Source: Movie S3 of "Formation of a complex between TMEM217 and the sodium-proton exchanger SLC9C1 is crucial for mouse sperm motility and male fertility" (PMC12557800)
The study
The authors ask what TMEM217, a transmembrane protein of uncharacterized function expressed mainly in the testis, does in male germ cells. They made Tmem217 knockout (KO) mice by deleting the coding region with CRISPR/Cas9, and compared their sperm with those of wild-type (WT) mice.

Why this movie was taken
It is part of the sperm motility analysis. It shows mature spermatozoa from the cauda epididymis of Tmem217 KO mice after 10 min of incubation in capacitation medium; companion movies show WT sperm at 10 and 120 min and KO sperm at 120 min. Single panel, greyscale: sperm appear bright on a dark background. No fluorescent marker is mentioned for this movie, and the optics are not stated in the text available. Recorded at 50 frames per second and played at 20 frames per second (1/2.5 speed). About half of the file's 529 frames are repeats. No clock or scale bar is visible in the frames seen.

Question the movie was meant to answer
How do Tmem217 KO spermatozoa move, if at all, after 10 min of incubation, and how much do individual sperm differ?

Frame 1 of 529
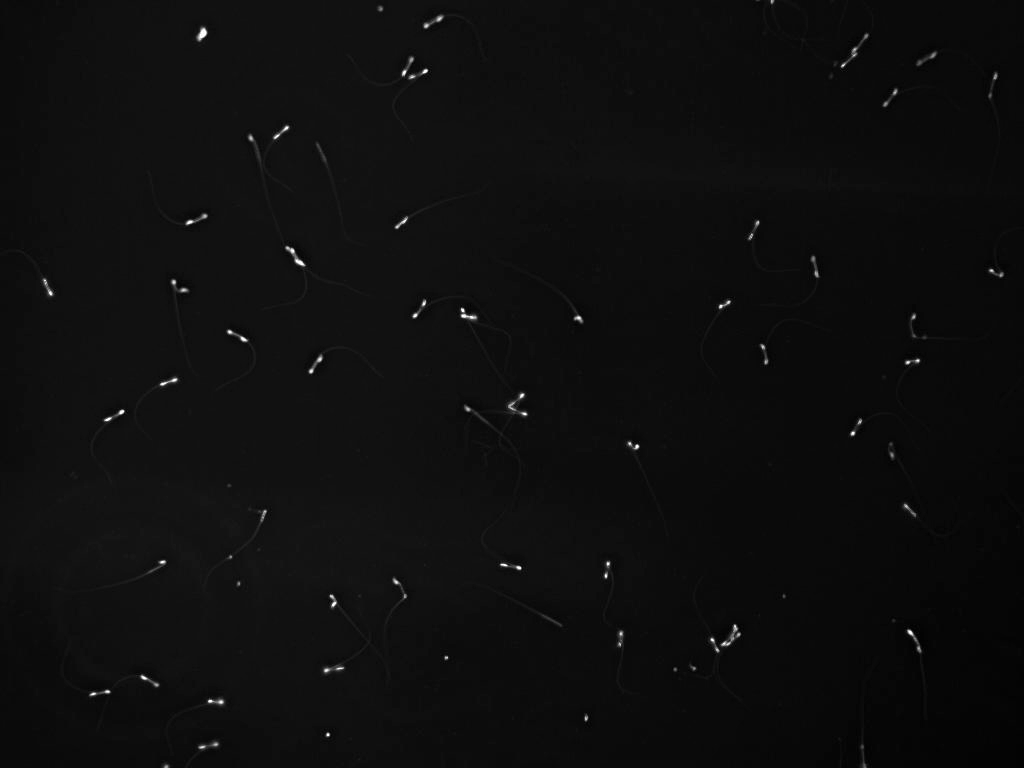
These are mature mouse sperm from the cauda epididymis, each a compact head carrying the DNA and acrosome, joined to a long flagellum. Inside the flagellum, dynein motors slide the microtubule doublets of the axoneme to make bends, supplied with ATP by midpiece mitochondria and by glycolysis in the principal piece. In normal mouse sperm, bicarbonate in the medium activates soluble adenylyl cyclase within minutes; cAMP and PKA then speed up the beat, and later calcium entry through CatSper supports hyperactivation. The movie tests whether cells without TMEM217 can still generate and propagate bends after 10 minutes in capacitation medium, which is early for hyperactivation.

Several dozen sperm lie scattered, mostly singly, with a few touching or overlapping. The strongly scattering heads stand out, while the thin tails are faint, so their tips may be lost from view. Most cells look complete, so flagellum assembly is not grossly blocked. Many flagella hold one smooth arc, others are nearly straight, and a few bend sharply near the head; one carries a bead partway along its tail, possibly a retained cytoplasmic droplet. An arc could be one phase of a beat or a fixed resting curvature, so this frame alone cannot show which cells are motile.

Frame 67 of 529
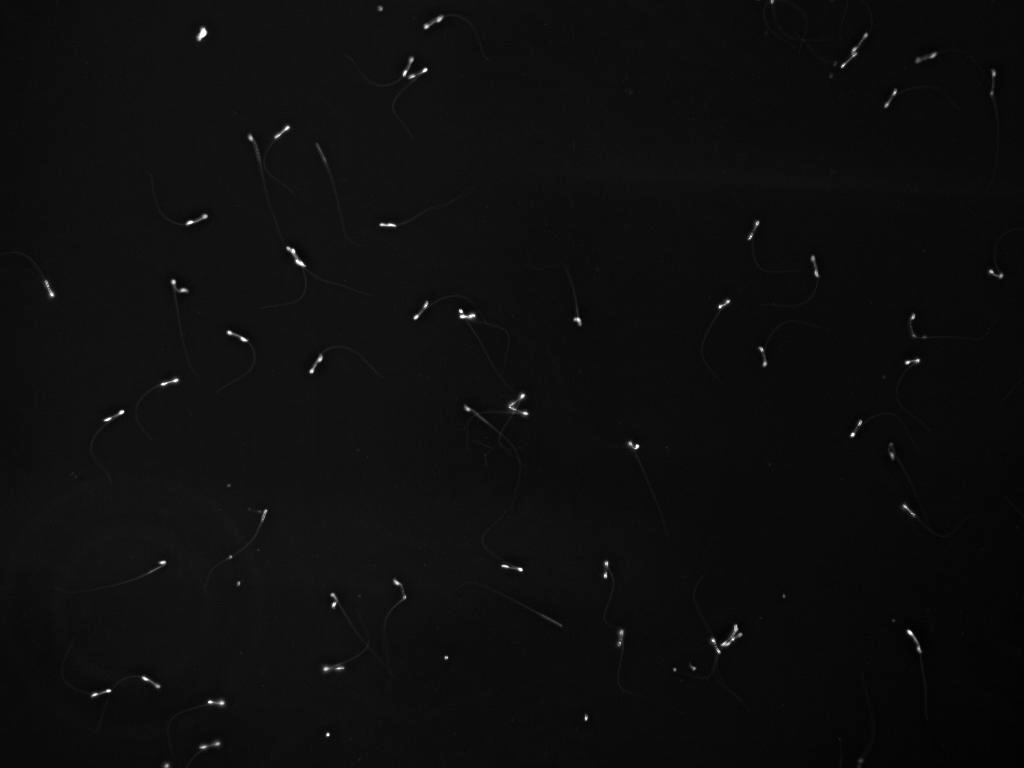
Only a few knockout sperm are producing active flagellar bends, while most hold their shape for this interval of about 1.3 s. Normal mouse sperm would complete many beats in that time. The smooth arcs of most cells keep the same curvature, so they are probably resting bends with little net dynein-driven sliding rather than phases of a beat.

Three cells differ clearly. One rocks its head and neck back and forth two to three times while advancing head-first by less than a head-plus-midpiece length, very roughly 10 µm/s if its tail is of normal length, so its bends give weak thrust. Another briefly hooks the outer part of its tail about three times and lets it spring back, with its head almost in place, perhaps stuck to the glass. A third, heading out of the field, passes alternating curves along its tail but creeps. Loss of TMEM217 therefore does not make every axoneme incapable of bending. The still cells might lack activating signals such as cAMP, lack ATP, or be dead; motion alone cannot separate these, and some wild-type sperm are also immotile.

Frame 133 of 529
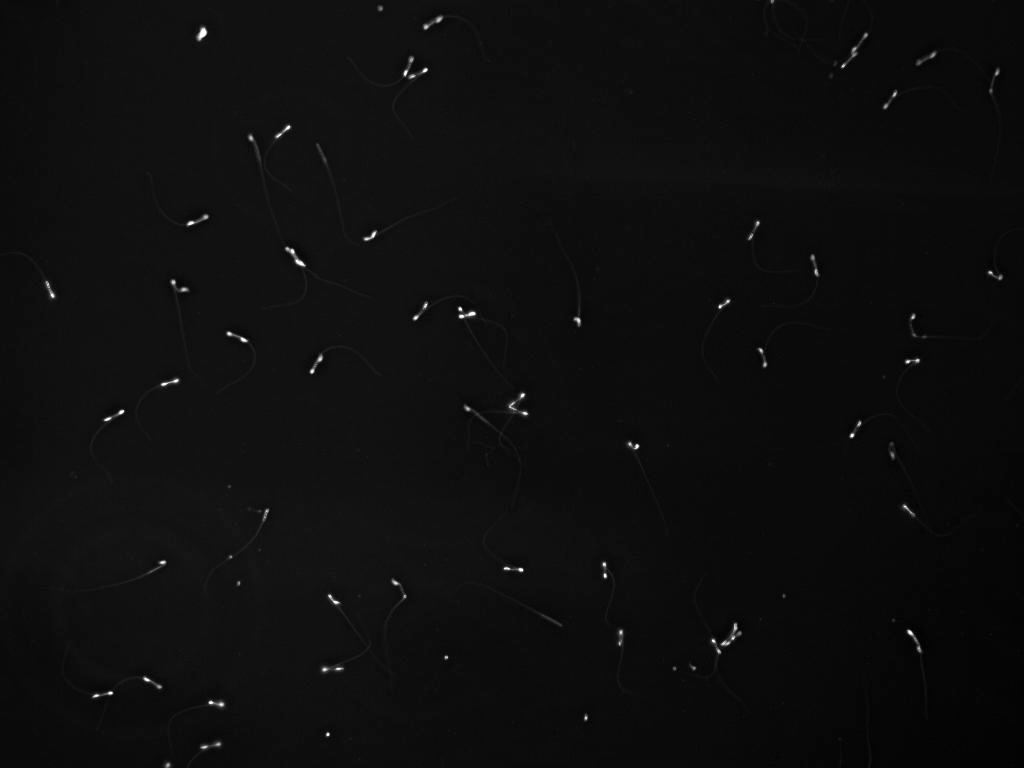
The knockout sperm remain divided between a few working axonemes and a quiet majority, over another 1.3 s. The advancing cell rocks its head and neck about four times and moves forward by about one head-plus-midpiece length, very roughly 18 µm/s. Dynein is therefore still driving alternating bends in it, at about three per second, but they give only modest thrust. The cell with the near-stationary head again hooks its outer tail and releases it, and it has pivoted around its head, so a stuck head seems to turn that work into rotation without travel.

Other cells are active in slower ways. The sperm leaving the field still undulates its tail. One at another edge changes its head angle. One that was folded near its head opens until almost straight and starts to bend the other way, either by slow local sliding or because the folded cell is rolling. Most flagella hold the same arc, which supports resting curvature. Such graded activity probably reflects cell-to-cell differences in activation or ATP supply rather than one uniform structural block, but motion alone cannot say which.

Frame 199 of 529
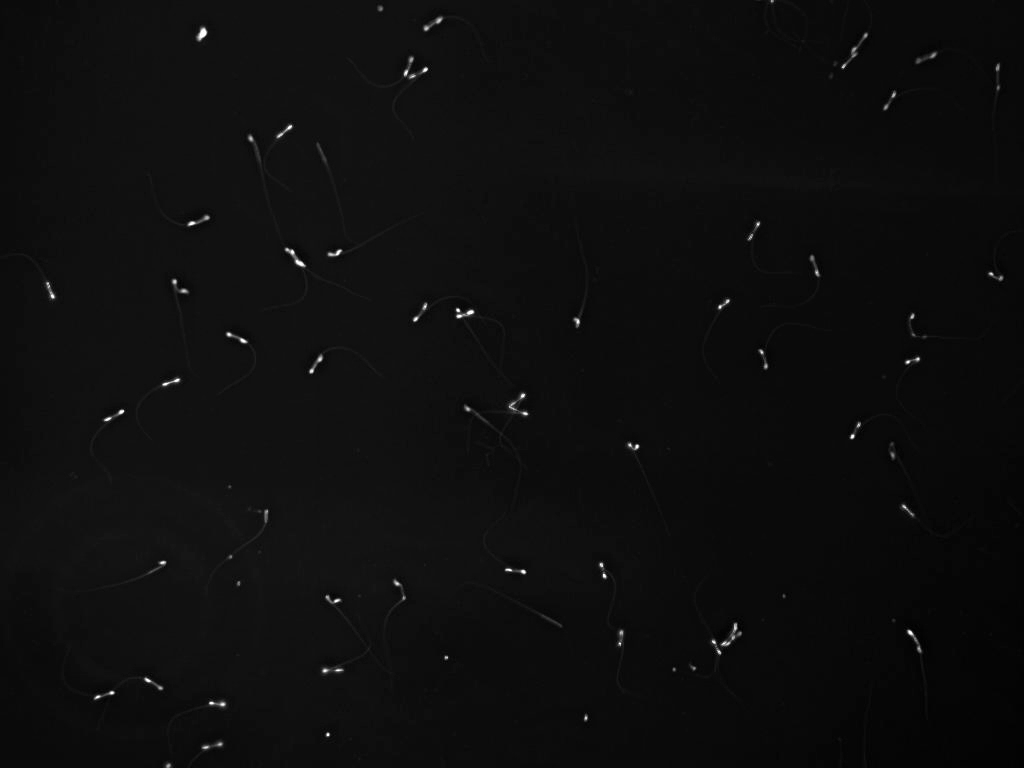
The swimming knockout sperm turns axonemal bending into nearly straight head-first progress, while most of its neighbours stay quiet. Its head and neck flick from side to side about six times in 1.3 s, faster than before, as it advances a little over a third of its visible length. Since mouse sperm are about 120 µm long, that is very roughly 35 µm/s, its best stretch so far though still slow. Its dynein motors must be fuelled and switching sides in a coordinated way, even without TMEM217, and faster switching goes with more travel.

The sperm with a near-stationary head hooks its tail and straightens it again, which fits beating while tethered. The cell whose fold had opened bends to the opposite side into a V and holds it, so bending there seems local rather than a full travelling wave. Most flagella keep their earlier curvature. The defect therefore probably lies in how many cells become or stay active, though wild-type counts are needed to show that.

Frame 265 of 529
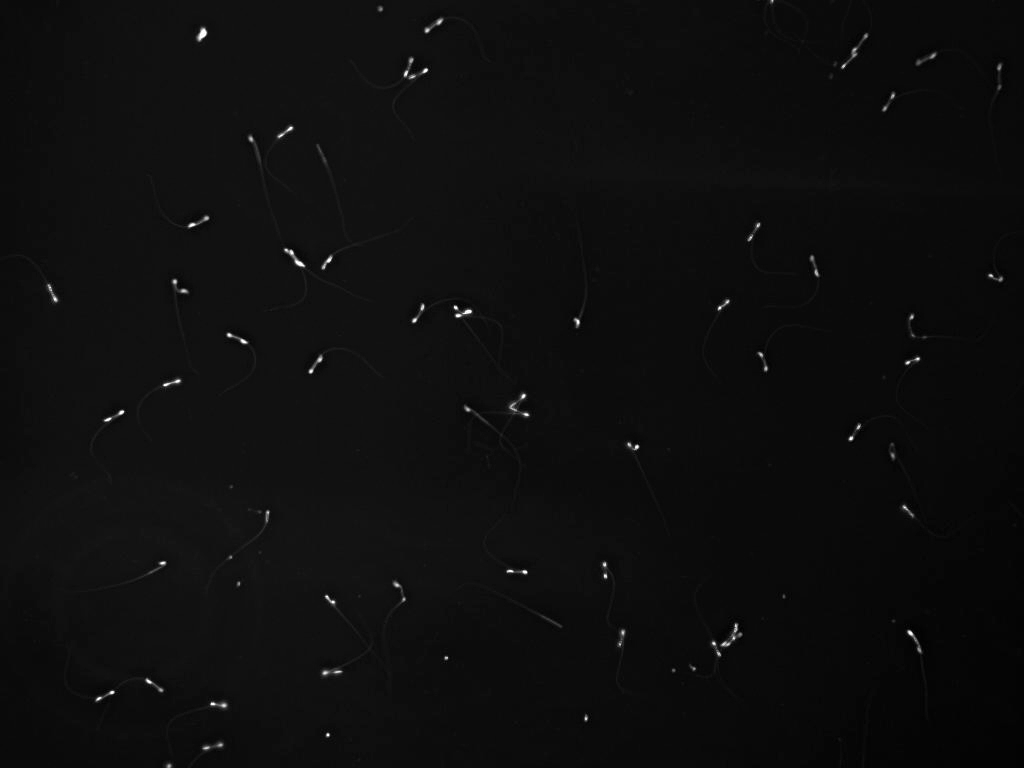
Dynein-driven beating remains confined to very few knockout sperm, and even the most active one gets little travel from it. This cell, now beside an overlapping pair, flips its head and midpiece between two angles about three times in 1.3 s, half its previous rate. It advances head-first by only about half a head-plus-midpiece length, very roughly 10 µm/s, so its earlier pace was not sustained.

The sperm bent into a V slowly opens until it is almost straight, with its head nearly in place. One slow, local unbending looks more like sliding that relaxes, a fold that springs back, or a folded cell rolling than a travelling wave. The tethered sperm also goes quiet, holding its tail in one shallow arc.

Most other flagella keep their arcs or folds. Mouse sperm lacking soluble adenylyl cyclase barely twitch, and cAMP analogues restore their motility [PMC11855772]; mouse sperm without the Na⁺/H⁺ exchanger SLC9C1 show defective cAMP signalling [PMC10620091]. A weak cAMP signal is therefore a plausible guess, but this movie cannot test it.

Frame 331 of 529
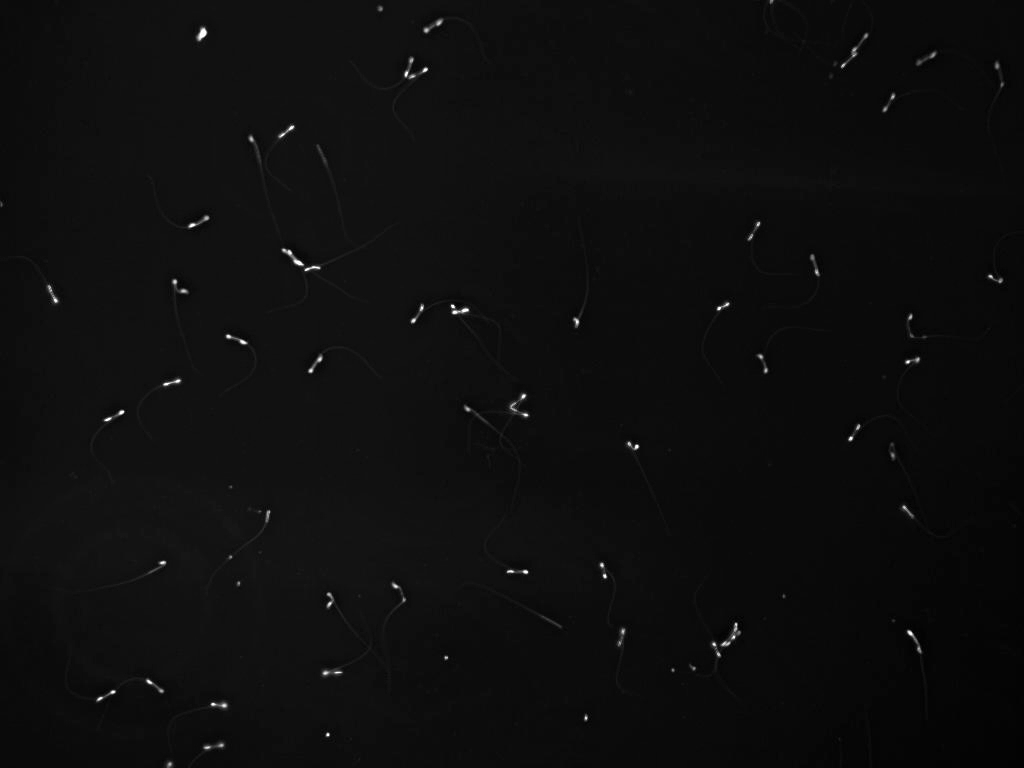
The same lone swimmer still converts dynein-driven bending into slight forward travel, and it has now reached the overlapping pair ahead of it. Its head and midpiece swing between two angles only two or three times in 1.3 s, as it advances a little under one head-plus-midpiece length, very roughly 13 µm/s. Whether it touches the pair or passes above them is not yet clear.

The sperm that was almost straight at the last note completes its opening and then bends near its head again over most of a second, back to the side on which it was folded at the start. This two-sided alternation weakens the relaxation or spring-back reading. Dynein in the proximal flagellum may be working both ways, very slowly and without sending an obvious wave down the tail, although a folded cell rolling about its tail would look similar.

An edge sperm also changes its head angle, with its tail now curved the opposite way from the start. The rest keep their curvature, so bending without useful propulsion seems a separate state from full quiescence.

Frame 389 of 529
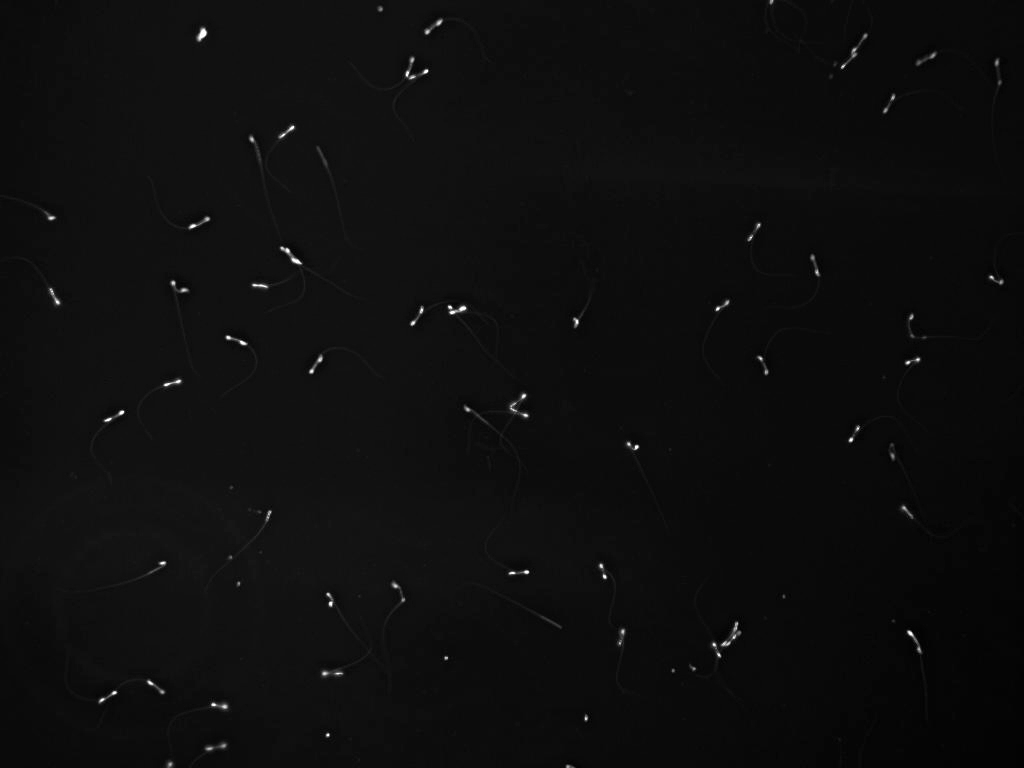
A second motile knockout sperm in the open field shows that coordinated axonemal beating is not peculiar to one cell. It enters from the field's edge and swims head-first, its head weaving from side to side and its tail trailing behind, by roughly two head-plus-midpiece lengths in about 1.2 s. The earlier swimmer is therefore no longer alone.

That first swimmer makes little headway beside the overlapping pair, then clears it and covers almost two such lengths in the later half of the interval. Its head and midpiece swing through wide angles, briefly forming a hook, and the swings quicken to about six per second as it speeds up. The tail behind also changes shape, so bends probably travel beyond the neck. The pair stays put, so the swimmer is not firmly attached to it; passing at another depth or brief contact are both possible. Both cells average very roughly 50–60 µm/s, showing that some TMEM217-null axonemes can produce useful thrust.

One sperm with a nearly fixed head again shifts its tail, while most neighbours remain quiescent.

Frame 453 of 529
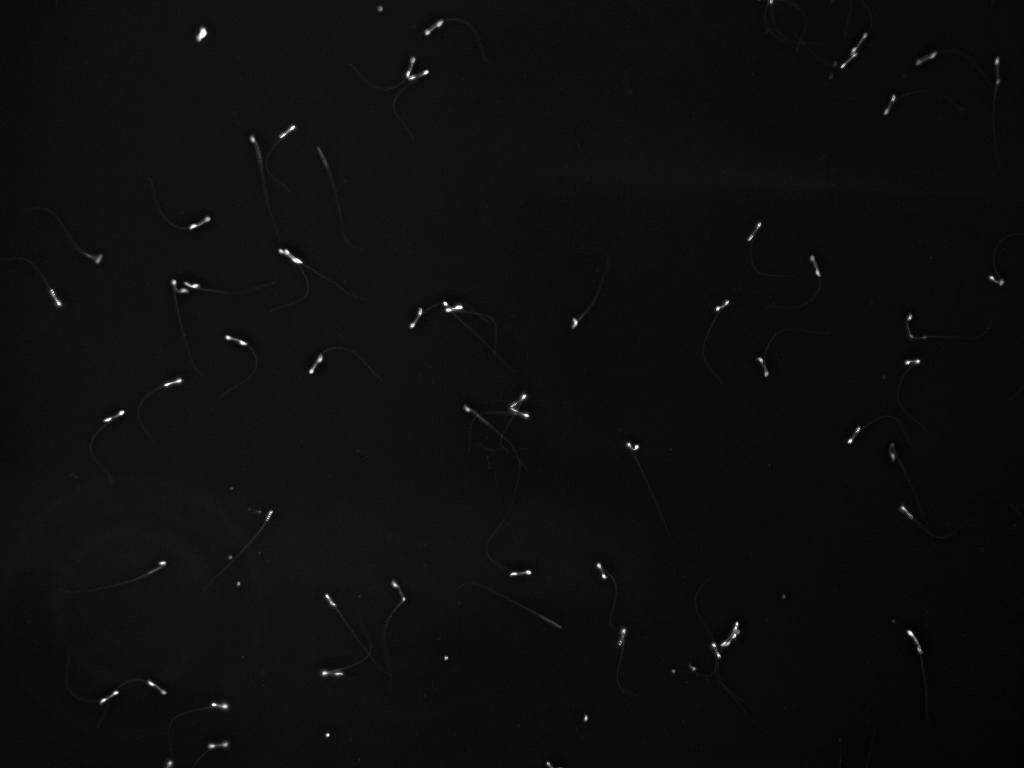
Two knockout sperm are now sustaining dynein-driven propulsion, each covering about half to two-thirds of its visible length in roughly 1.3 s, very roughly 50–60 µm/s. Thrust fluctuates within the first one. It moves through open fluid at about 30 µm/s for half the interval, its head and midpiece swinging slowly, then surges to about 90 µm/s as the swings quicken to about seven per second and its tail straightens out behind it. Faster switching of its dynein motors is thus a simple source of the extra thrust. It ends against or over a folded, quiet neighbour. A slow phase with nothing in its way weakens contact as the explanation for its earlier delay beside the pair. The second cell zigzags inward at a fairly even pace; its head looks dimmer and hooked at the end, as it does during fast sideways sweeps, so motion blur may explain the dimming.

A tethered sperm again curls its tail, and the cell that folds near its head opens again to nearly straight. Most others stay quiescent, showing no sign of recruitment into swimming, though another sperm rocks its head in and out of view at the field's edge.

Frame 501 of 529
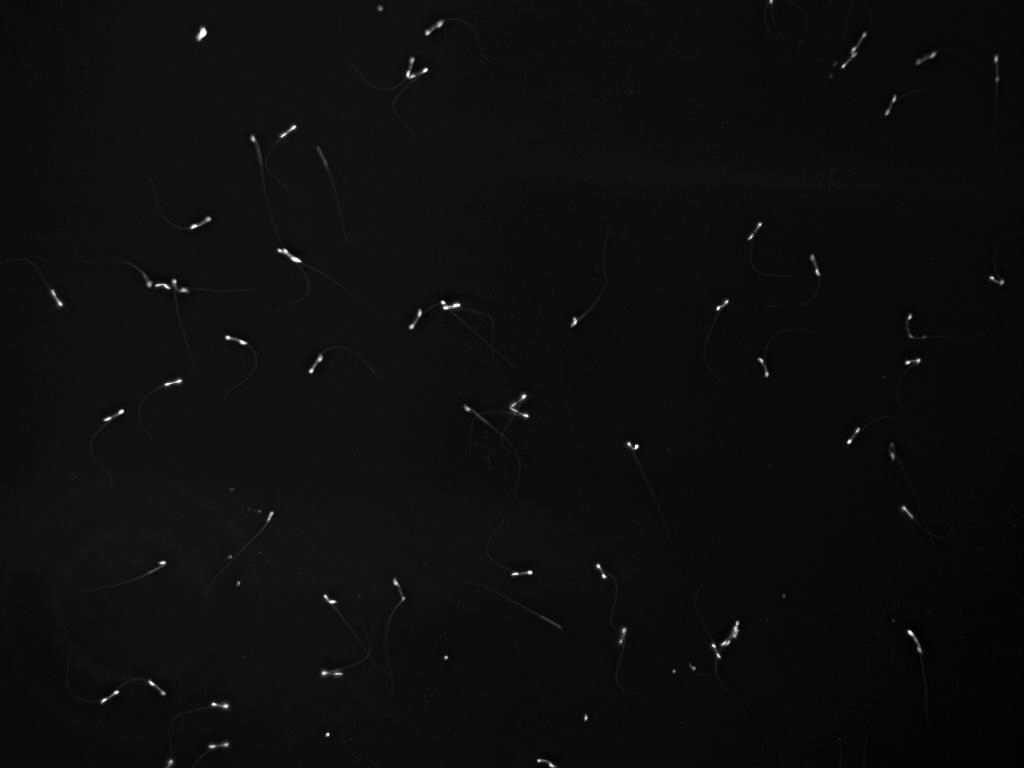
Both knockout swimmers keep beating, but they turn it into travel unequally. The second cell zigzags about half its visible length in roughly 1 s, very roughly 70 µm/s, its head weaving about three to four times per second. Its head and flagellum pass from hooked to nearly straight and back to hooked, with the tail trailing, as expected if bends pass down the axoneme. Its head dims mainly when sweeping fast and brightens when slow, so it was not simply leaving focus or stopping; motion blur is the simplest reading, with some out-of-plane bending or rolling possible.

The first swimmer works past the folded, quiet neighbour, swinging its head and midpiece but advancing only about one and a half head-plus-midpiece lengths. Contact may slow it here, though it has also slowed in open fluid. The two swimmers end almost head to head, probably by chance.

Another sperm rocks its head and midpiece into view at the field's edge with little advance. The tethered tail straightens from its hook, and the slow folder starts to bend near its head again, toward the side opposite its last fold, as expected of slow two-sided bending or rolling. Most other cells remain quiescent, so differences in activity among cells persist.

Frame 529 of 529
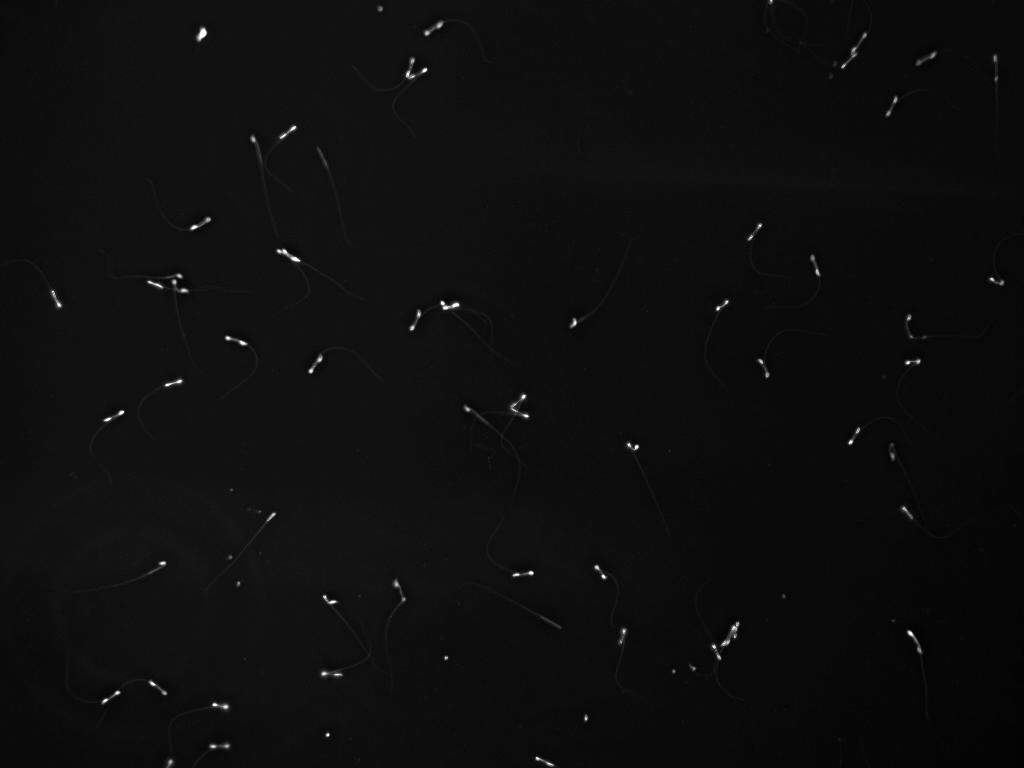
Both knockout swimmers are still beating as the movie ends, and their opposed paths now cross beside the folded, quiet cell. The second swimmer pushes on past the first to lie over that neighbour, gaining about one and a half head-plus-midpiece lengths in about 0.6 s, very roughly 70 µm/s. The first keeps flexing its head and midpiece between hooked and straighter shapes but gains much less than one such length. Overlap makes their outlines hard to separate. Crowding therefore need not stop a vigorous cell, though the two may swim at different depths.

The tethered sperm hooks its tail strongly and then sweeps it outward to a straighter shape, pivoting further about its head. The slow folder deepens its bend, and a sperm at the field's edge flicks its head angle and returns. Most others hold their curvature.

Loss of TMEM217 thus leaves some axonemes capable of useful thrust after 10 minutes, alongside tethered or locally bending cells and a quiescent majority. A shortfall in pH, cAMP or ATP remains a guess from this movie alone; whether the pattern differs from normal needs the wild-type movies.

